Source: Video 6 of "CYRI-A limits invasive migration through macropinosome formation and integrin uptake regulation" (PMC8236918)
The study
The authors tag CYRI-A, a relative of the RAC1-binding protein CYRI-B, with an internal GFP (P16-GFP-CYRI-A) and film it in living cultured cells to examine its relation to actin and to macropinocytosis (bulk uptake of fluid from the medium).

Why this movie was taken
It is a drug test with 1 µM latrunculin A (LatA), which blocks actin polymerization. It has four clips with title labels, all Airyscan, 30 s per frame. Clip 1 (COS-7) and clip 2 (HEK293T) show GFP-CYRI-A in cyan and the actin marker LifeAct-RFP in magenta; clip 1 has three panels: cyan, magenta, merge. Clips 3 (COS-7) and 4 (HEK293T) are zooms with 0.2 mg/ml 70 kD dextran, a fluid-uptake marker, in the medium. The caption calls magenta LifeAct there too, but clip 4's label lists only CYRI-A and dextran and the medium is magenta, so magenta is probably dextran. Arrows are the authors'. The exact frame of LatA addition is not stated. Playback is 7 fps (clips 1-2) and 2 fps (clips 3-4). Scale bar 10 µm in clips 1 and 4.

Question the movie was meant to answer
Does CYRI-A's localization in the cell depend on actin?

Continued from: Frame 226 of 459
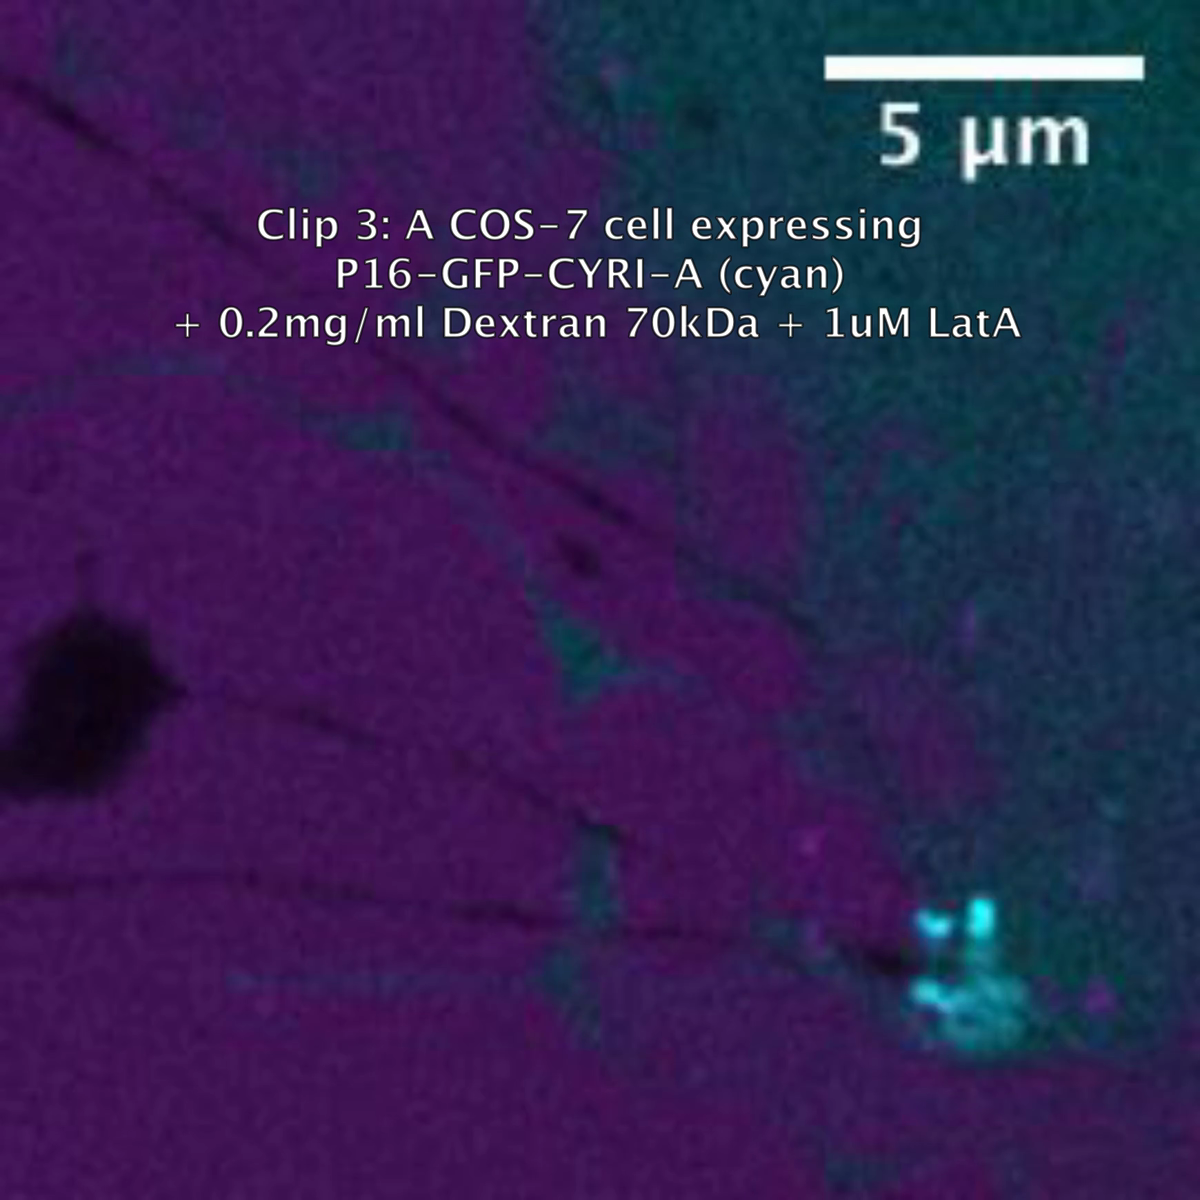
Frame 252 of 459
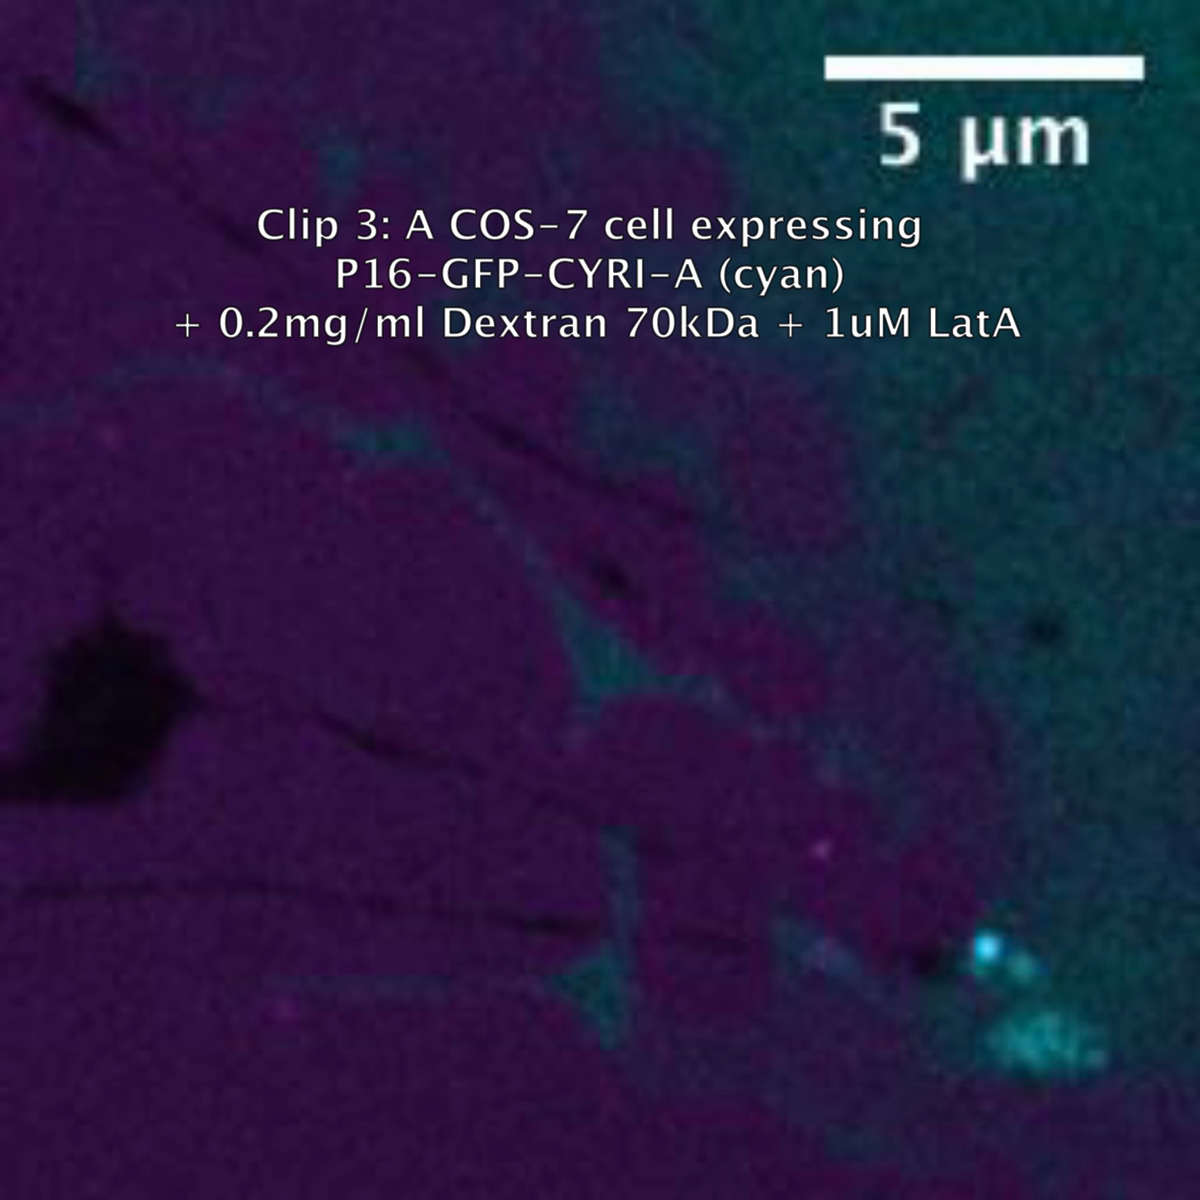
The COS-7 cell completes another CYRI-A pulse under LatA and starts a new one, so recruitment stays local and repeated. Bright CYRI-A bodies at the end of the neighbour's process first swell and cluster, then dim until only the pale tangle remains. One or two fresh spots then light up at the process tip. A small CYRI-A spot with a thin tail also appears briefly deeper in the cell, possibly a tubule, but it cannot be linked to the spots that follow.

Early on, a few dextran-rich spots about 0.5 µm across lie just inward of the tangle without a CYRI-A coat, and then disappear. They could be fluid-filled vesicles that had already shed CYRI-A, or folds still open outside. The newest spot's pale core hints at dextran, but is too small to show a coated lumen.

The tangle moves inward about 1 µm, partly with an overall shift, as the margin slowly retracts. This fits membrane gathering there, though local RAC1 activity remains a guess.

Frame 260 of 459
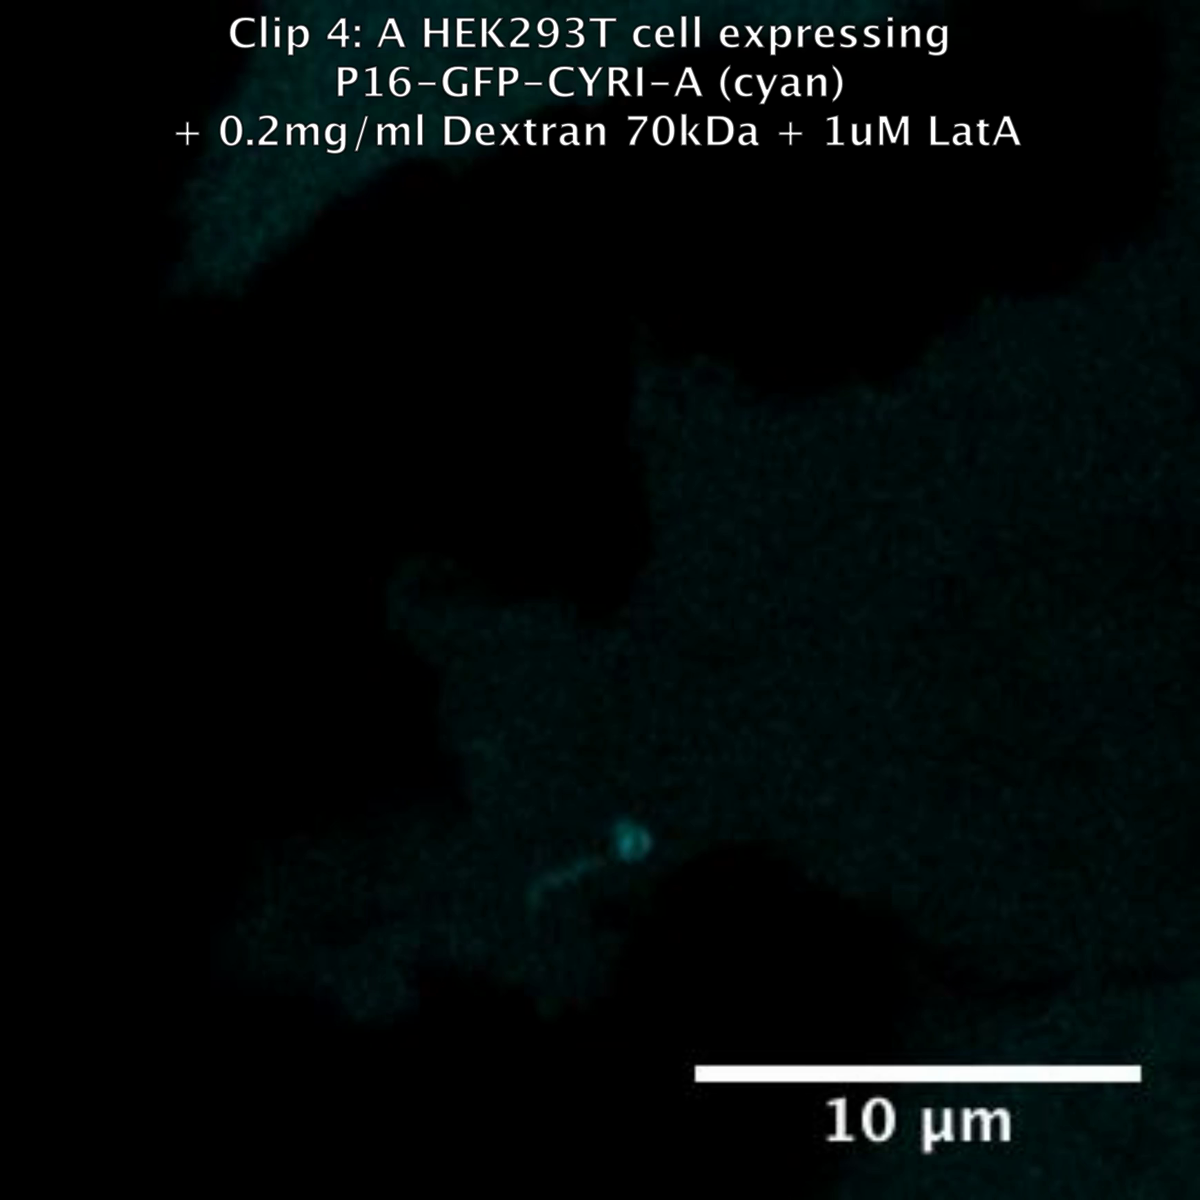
The movie now moves to HEK293T cells, where CYRI-A already coats membrane at the start, so nothing here continues from the retracting COS-7 cell. Near a concave stretch of one cell's margin, CYRI-A outlines a ring about 0.9 µm across with a dimmer core. A thin CYRI-A tubule about 2 µm long runs toward the ring, though a continuous link is not clear. This looks like a vesicle with a tubule, perhaps a macropinosome or an endosome sorting membrane away; CYRI-A binding active RAC1 there is a guess. Elsewhere CYRI-A is weak and cytosolic, including in a brighter neighbour.

No dextran signal is visible, even in the medium. If dextran and LatA are added together, as may have happened in clip 3, this is before treatment, but actin is unlabelled and cannot confirm it. The ring therefore cannot yet be shown to hold swallowed fluid. Because coated structures may predate LatA, only CYRI-A coats that newly appear after the drug will test actin independence.

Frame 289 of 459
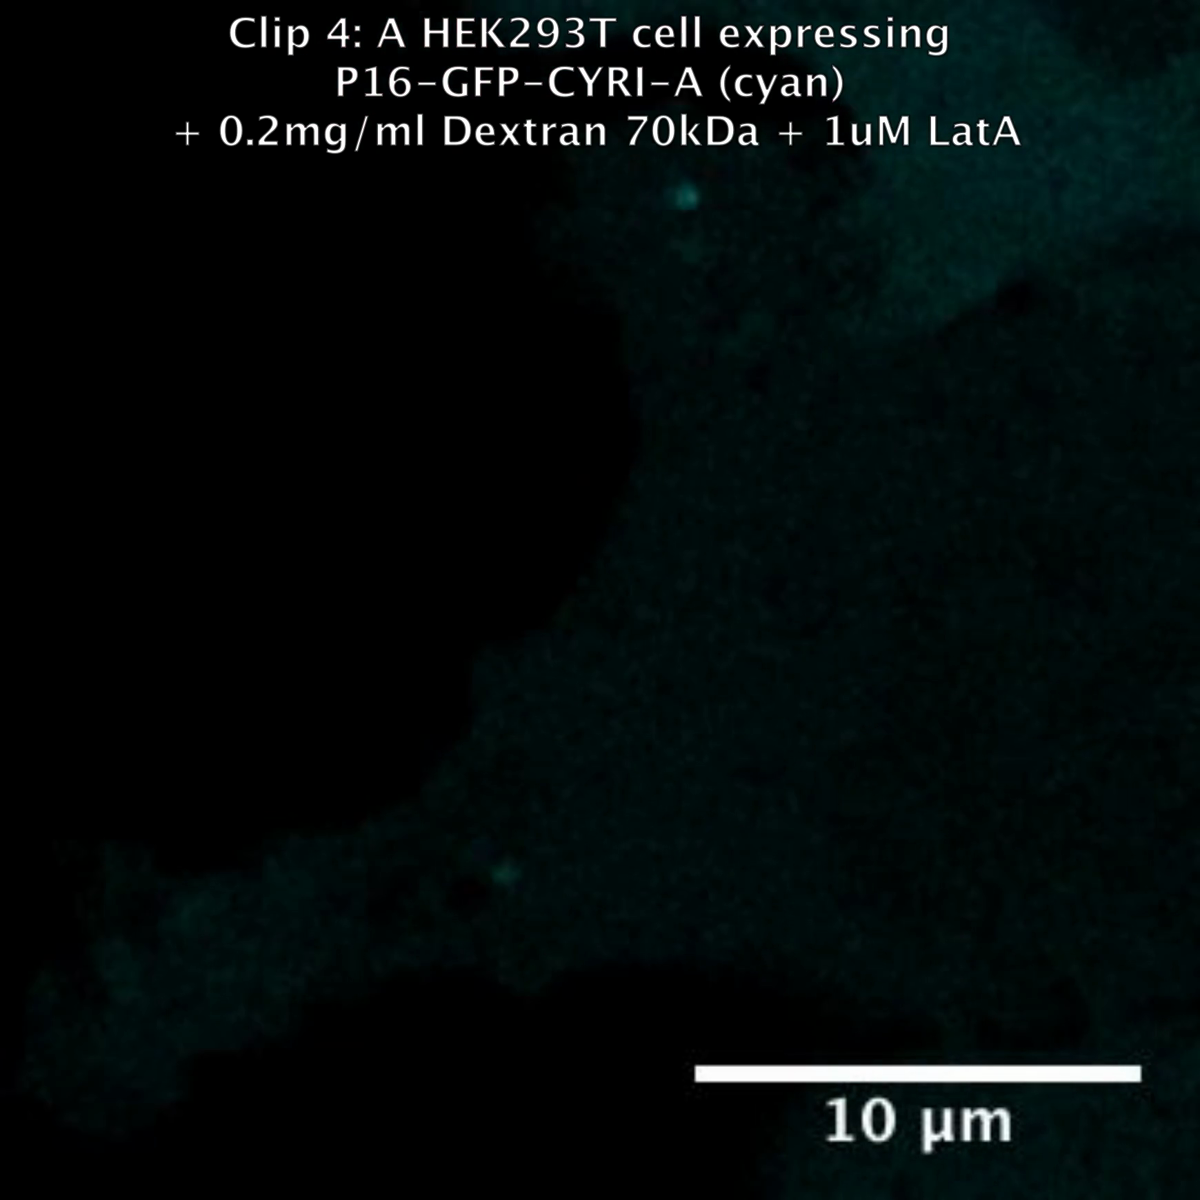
This HEK293T cell repeatedly loads CYRI-A onto vesicles and sheds it within a time point or two, as other work describes for macropinosomes. After the first ring and tubule, CYRI-A outlines an oval vesicle about 2 µm across with a bright spot on its rim, beside an elongated body. All these coats are then gone, leaving an unlabelled gap about 1 µm wide further inward, possibly the same vesicle stripped of CYRI-A and shrunken. New coated bodies with tubule-like tails appear in two margin extensions and dwindle to small rings and spots by the end. The tails could be membrane being removed as vesicles shrink.

The margin still protrudes, with a process lengthening outward and a brighter neighbour spreading into contact. With no dextran visible, this is probably untreated behaviour, driven by intact actin. Such rapid turnover matches the brief CYRI-A spots of clip 2, which came and went both before and after its visible actin was lost.

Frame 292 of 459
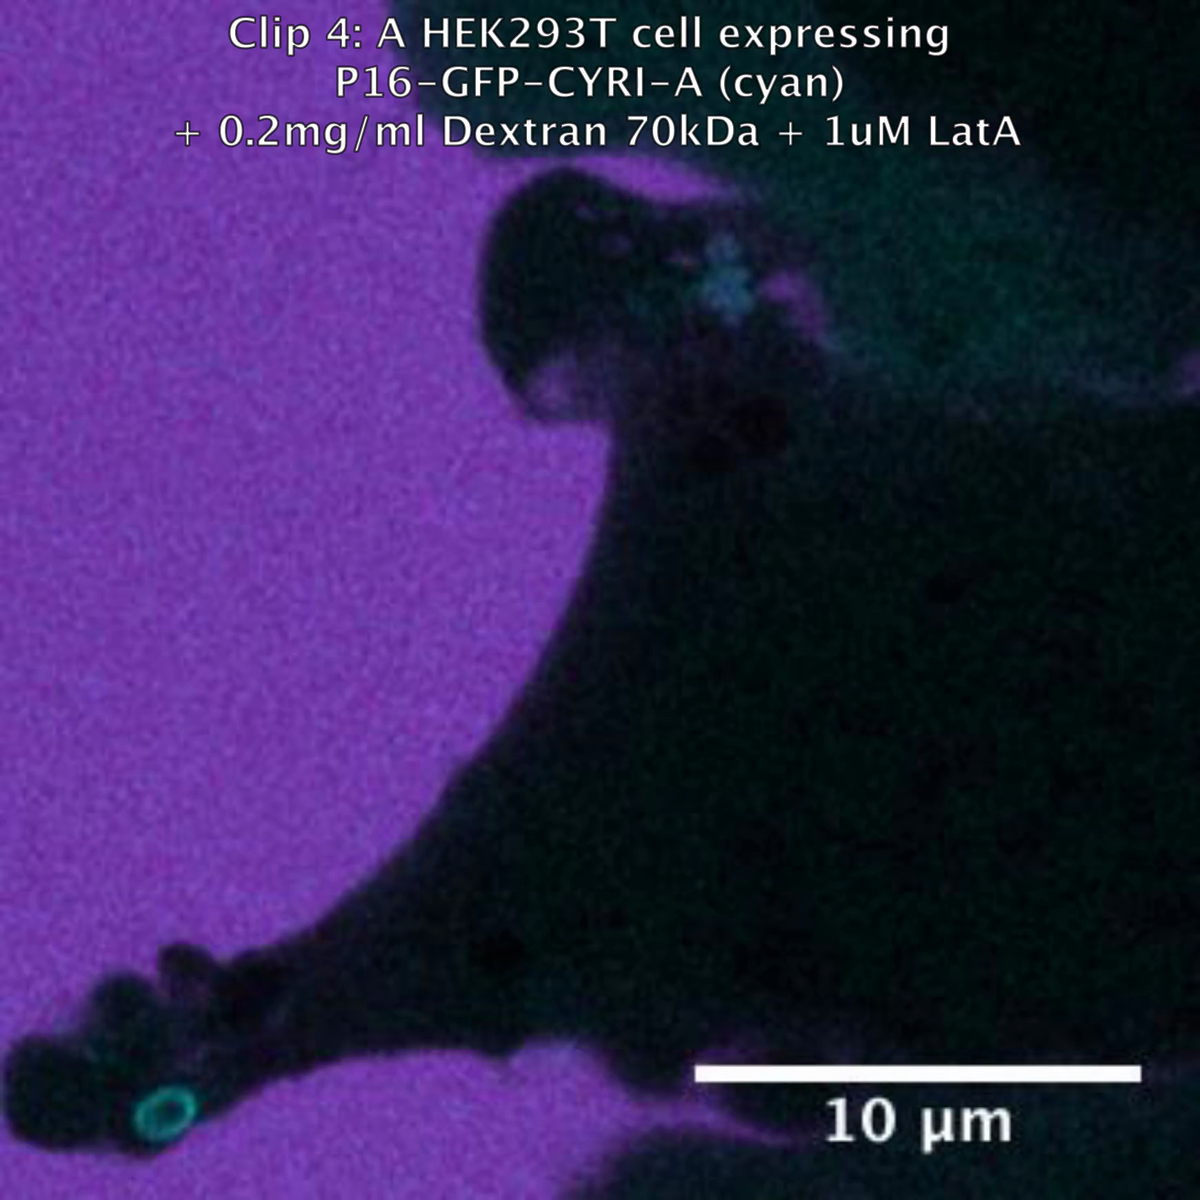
The HEK293T cell now has dextran around it, and probably LatA, and it has changed shape in a single step. Its irregular, protruding edge has become a smooth, taut concave arc, while both extensions end in rounded, bleb-like lobes. That fits a cortex losing actin, with tension drawing the margin in and pressure swelling weak spots. However, actin is unlabelled, and recording may have paused or refocused during addition.

CYRI-A still coats membrane: a sharp ring about 1.3 µm across sits in the lower extension, where none was visible before. Its lumen lacks dextran, so it probably closed before dextran arrived or is another endosome; it does not show uptake under LatA. Near the brighter neighbour, a pale CYRI-A cluster seems to overlap dextran, beside uncoated dextran patches. These could be swallowed fluid or folds between the cells. The coats may have loaded after the drug, but this jump hides when.

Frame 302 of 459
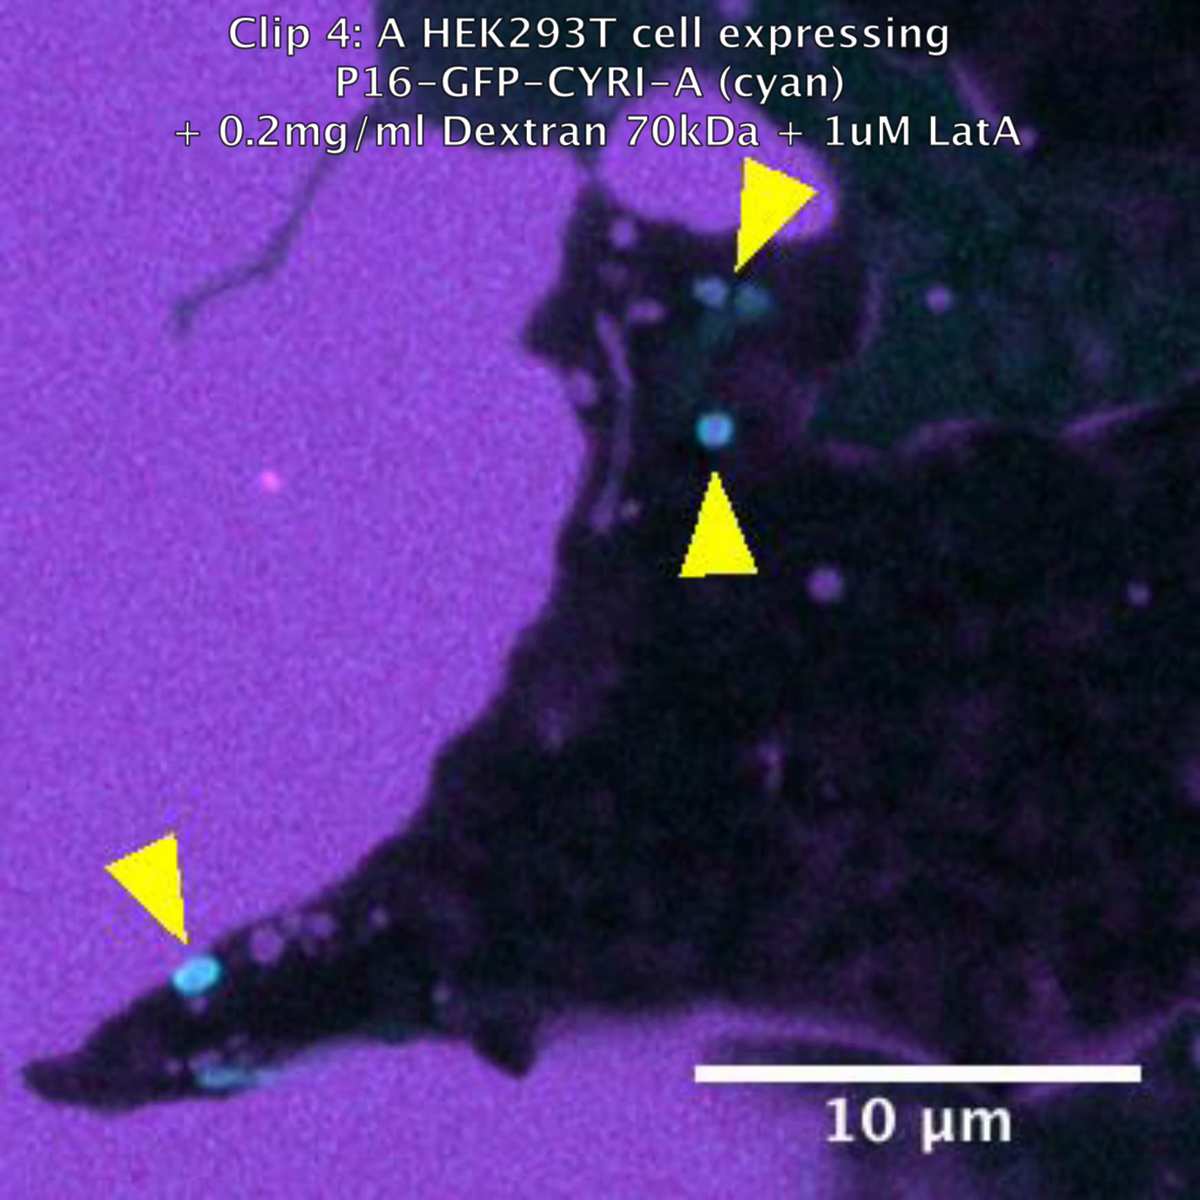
The HEK293T cell now loads CYRI-A onto fluid-filled compartments in the presence of LatA, strong evidence that recruitment does not need new actin assembly. The pale cluster near the brighter neighbour resolves into two adjoining rings, one of them clearly holding dextran. One dextran-containing ring is seen at the next time point, then a coated body about 0.8 µm across filled to roughly 60% of the medium's level, plus a fainter pair without clear dextran. In the other extension, the dextran-free ring is last clear early on, and a bright CYRI-A and dextran-positive oval appears at the margin. These bodies change too fast to track individually, and those near the surface may still be open.

Many dextran vesicles and tubules have no CYRI-A coat, so dextran-filled membrane alone does not recruit it; local active RAC1 could choose which, but that is a guess. One tubule reaches nearly 5 µm. It may be an invagination that cannot pinch off without actin, as in other cells. The blebs are gone and the extensions taper, as membrane probably slackens and folds inward; in suspended epithelial cells, losing cortical actin does let the membrane fold inward and take up fluid (PMC11542918). Residual unlabelled actin remains possible.

